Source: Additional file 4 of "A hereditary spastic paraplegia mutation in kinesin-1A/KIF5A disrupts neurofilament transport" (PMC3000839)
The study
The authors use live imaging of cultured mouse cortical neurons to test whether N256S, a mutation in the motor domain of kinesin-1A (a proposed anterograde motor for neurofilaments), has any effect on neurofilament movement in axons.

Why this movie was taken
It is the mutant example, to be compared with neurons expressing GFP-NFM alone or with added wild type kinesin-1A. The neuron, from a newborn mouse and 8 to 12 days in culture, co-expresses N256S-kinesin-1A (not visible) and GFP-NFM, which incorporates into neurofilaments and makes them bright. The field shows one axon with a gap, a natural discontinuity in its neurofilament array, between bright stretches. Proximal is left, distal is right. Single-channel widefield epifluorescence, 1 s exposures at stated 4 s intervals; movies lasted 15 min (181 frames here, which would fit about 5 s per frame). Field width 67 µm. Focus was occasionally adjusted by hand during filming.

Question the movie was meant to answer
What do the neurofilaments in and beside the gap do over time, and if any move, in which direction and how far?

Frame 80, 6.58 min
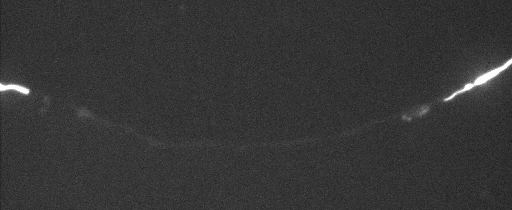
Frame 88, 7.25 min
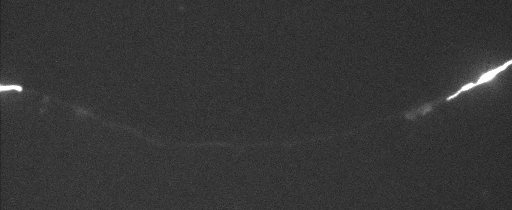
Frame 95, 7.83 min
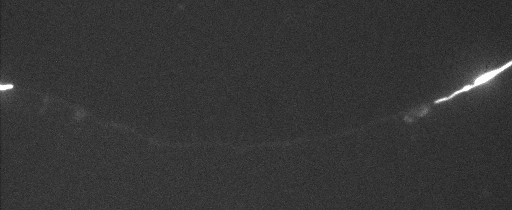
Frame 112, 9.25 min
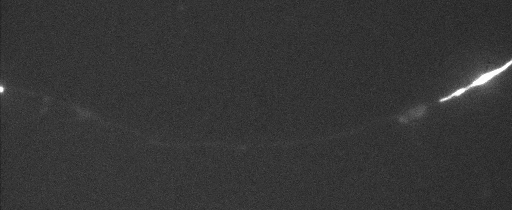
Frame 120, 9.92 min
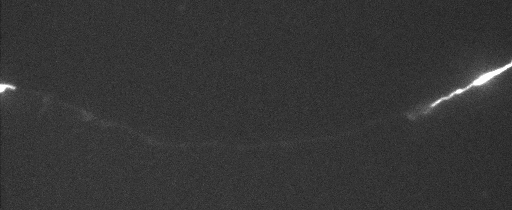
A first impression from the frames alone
A swelling behaves like a filament reservoir: it shrinks when the tip runs out, and then disappears. Seen: the swelling appears near 6.0 min and blurs into a taper briefly at 6.83 min. It then holds nearly the same place while the tip moves over 1 µm (7.25 to 8.08 min). It moves about 1 µm toward the gap as the tip withdraws (8.5 to 9.0 min). It becomes much smaller as the tip runs out between 9.42 and 9.83 min, and is gone after the next run (10.25 to 10.67 min). Inference: this may be a Z-fold or hairpin in one filament, whose overlap pays out as the end is pulled. Much of the apparent transport would then be unfolding under motor tension, with no net travel of the filament. Folding is known in other cultured neurons; the inverse link between swelling size and tip extension is what is worth measuring here.

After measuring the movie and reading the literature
Neurofilament lump shortens when its tip jumps forward
In one axon, a protruding neurofilament strand carries a small bright lump that lost about half a micrometre of length for each micrometre its tip jumped forward and partly regrew when the tip slipped back, as stored slack would, although whether the slack is a fold was not tested directly.

The deciding tests, unsaturated intensity and bleached marks, cannot be run on this compressed 8-bit movie. What follows is one lump in one axon.

A bright neurofilament strand pokes from the distal array into the gap and carries a lump 2 to 4 µm behind its tip. The strand is about equally bright in front of the lump and in the neck behind it, while the lump is 2.1 to 2.8 times brighter, so it looks like extra length. Between frames 85 and 124 the tip made five jumps over 0.3 µm. The lump's fitted excess shrank on each jump into the gap and grew on each withdrawal, 5 of 5 (4 of 5 in fit-free intensity). In the three largest, lump length changed from 1.66 to 1.12 µm, 1.06 to 1.35 µm, and 1.38 to 0.66 µm. Overall it changed about 0.5 µm per µm of tip travel (bootstrap 0.36 to 0.63; best time-shifted r 0.28 against 0.90). Strand width, a focus check, was steady.

A Z-shaped fold held on its distal side predicts one half. Overlapping ends of two filaments predict one; a short rider predicts zero. Between frames 103 and 104 the lump moved about 0.8 µm toward the gap with the tip still, which an overlap should not do. A rider could, but should not lose half its length as the tip jumps.

Several measurements speak against a simple Z-fold. In frames 105 to 117 brightness matched a simulated two-fold overlap better than a three-fold one. The lump lost 0.66 µm of strand for each µm gained, not one, so intensity is compressed or the bundle fed some strand. Without the largest jump the length slope is 0.39 to 0.44, and the highest fit-free threshold gives 0.22. From 120 to 124 the tip withdrew while the lump shrank and slid distally. The first reader's ending is not confirmed: at 125 the remnant merged with the bundle during a withdrawal. I therefore put stored slack at 75% and a Z-fold at 50%. Motor tension and any role of the mutation are untested.

Elsewhere, one measured filament in each of two movies kept near-constant length while crossing, and one in a GFP-NFM-only movie is suggestive but confounded.

The source text searched does not mention folding; Figures 2 to 4 do not show this movie, and Figure 5 was judged by caption. The same group states that neurofilaments often fold and unfurl when moving. Two primary folding papers were not read: one refused, one not tried. What may be left as new is the partial, reversible payout and the travelling lump.

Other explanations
1. Overlap of the ends of two unfolded filaments, about 13%. For: 2x intensity fits frames 105-117. Against: the rear edge should move with the front filament's tip (1.4 µm at frame 118) but moved 0.5 µm, while the front edge moved 0.2 µm the other way; the overlap should not shift 0.8 µm toward the gap while the tip is still (103 to 104); predicted length slope 1, bootstrap 0.36-0.63.
2. Short separate filament riding on a long one, about 9%. For: explains lump motion with a still tip (103-104) and sliding distally (120-124), and 2x intensity. Against: predicted slope 0, and it should not lose half its length in the frame when the tip jumps.
3. Focus or saturation, about 2%. Against: strand width constant; several thresholds agree, though the fit-free 1.7x one weakly (0.22).
4. Membrane organelle, about 1%. The organelle-like patch near the gap edge is much dimmer and broader.
An irregular loop or buckle rather than a Z is inside the 75% and cannot be separated from it here.

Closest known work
Nearest paper opened: PMC9410771 (eNeuro 2022, 'Neurofilament Transport Is Bidirectional In Vivo'), opened by keyword passages, checks. It says neurofilaments often fold back on themselves, tend to unfurl to full extension when they move, sometimes shuttle as in a tug-of-war, and were rarely seen moving while folded. Same: folding and unfurling tied to motion. Left as possibly new: stepwise, partial and reversible payout with a length slope near one half, and a lump that travels while the tip is still.
Not opened: PMC3415975 (Taylor, Wang, Brown 2012, 'Neurofilaments are flexible polymers that often fold and unfold but they move in a fully extended configuration'; never tried). PMC6019213 (Fenn, Monsma, Brown 2018) was refused; PMC6005378 (Fenn et al. 2018) was refused, a check. These could already contain the detail above.
PMC10035772 opened by keyword: no statement on filament folding in the passages returned.

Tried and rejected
- First neck window confused lump and bundle in frames 73-104; redone in a check, with frames 73-84 excluded.
- Strict conservation (excess slope 1): not met (0.66-0.73).
- Clean 3x ratio: not met.
- Strict inverse rule at all times: not met (120-124).
- 'Gone after the next run': replaced by merging with the bundle at 125.
- Motion blur: rejected, the lump stays small for 118-124. Focus and repeated frames: rejected.
- S2 frames 139-145: filament shortens but total intensity rises by about 40-50%, so a second filament joined; not counted.
- Effect of N256S: not testable from one event.

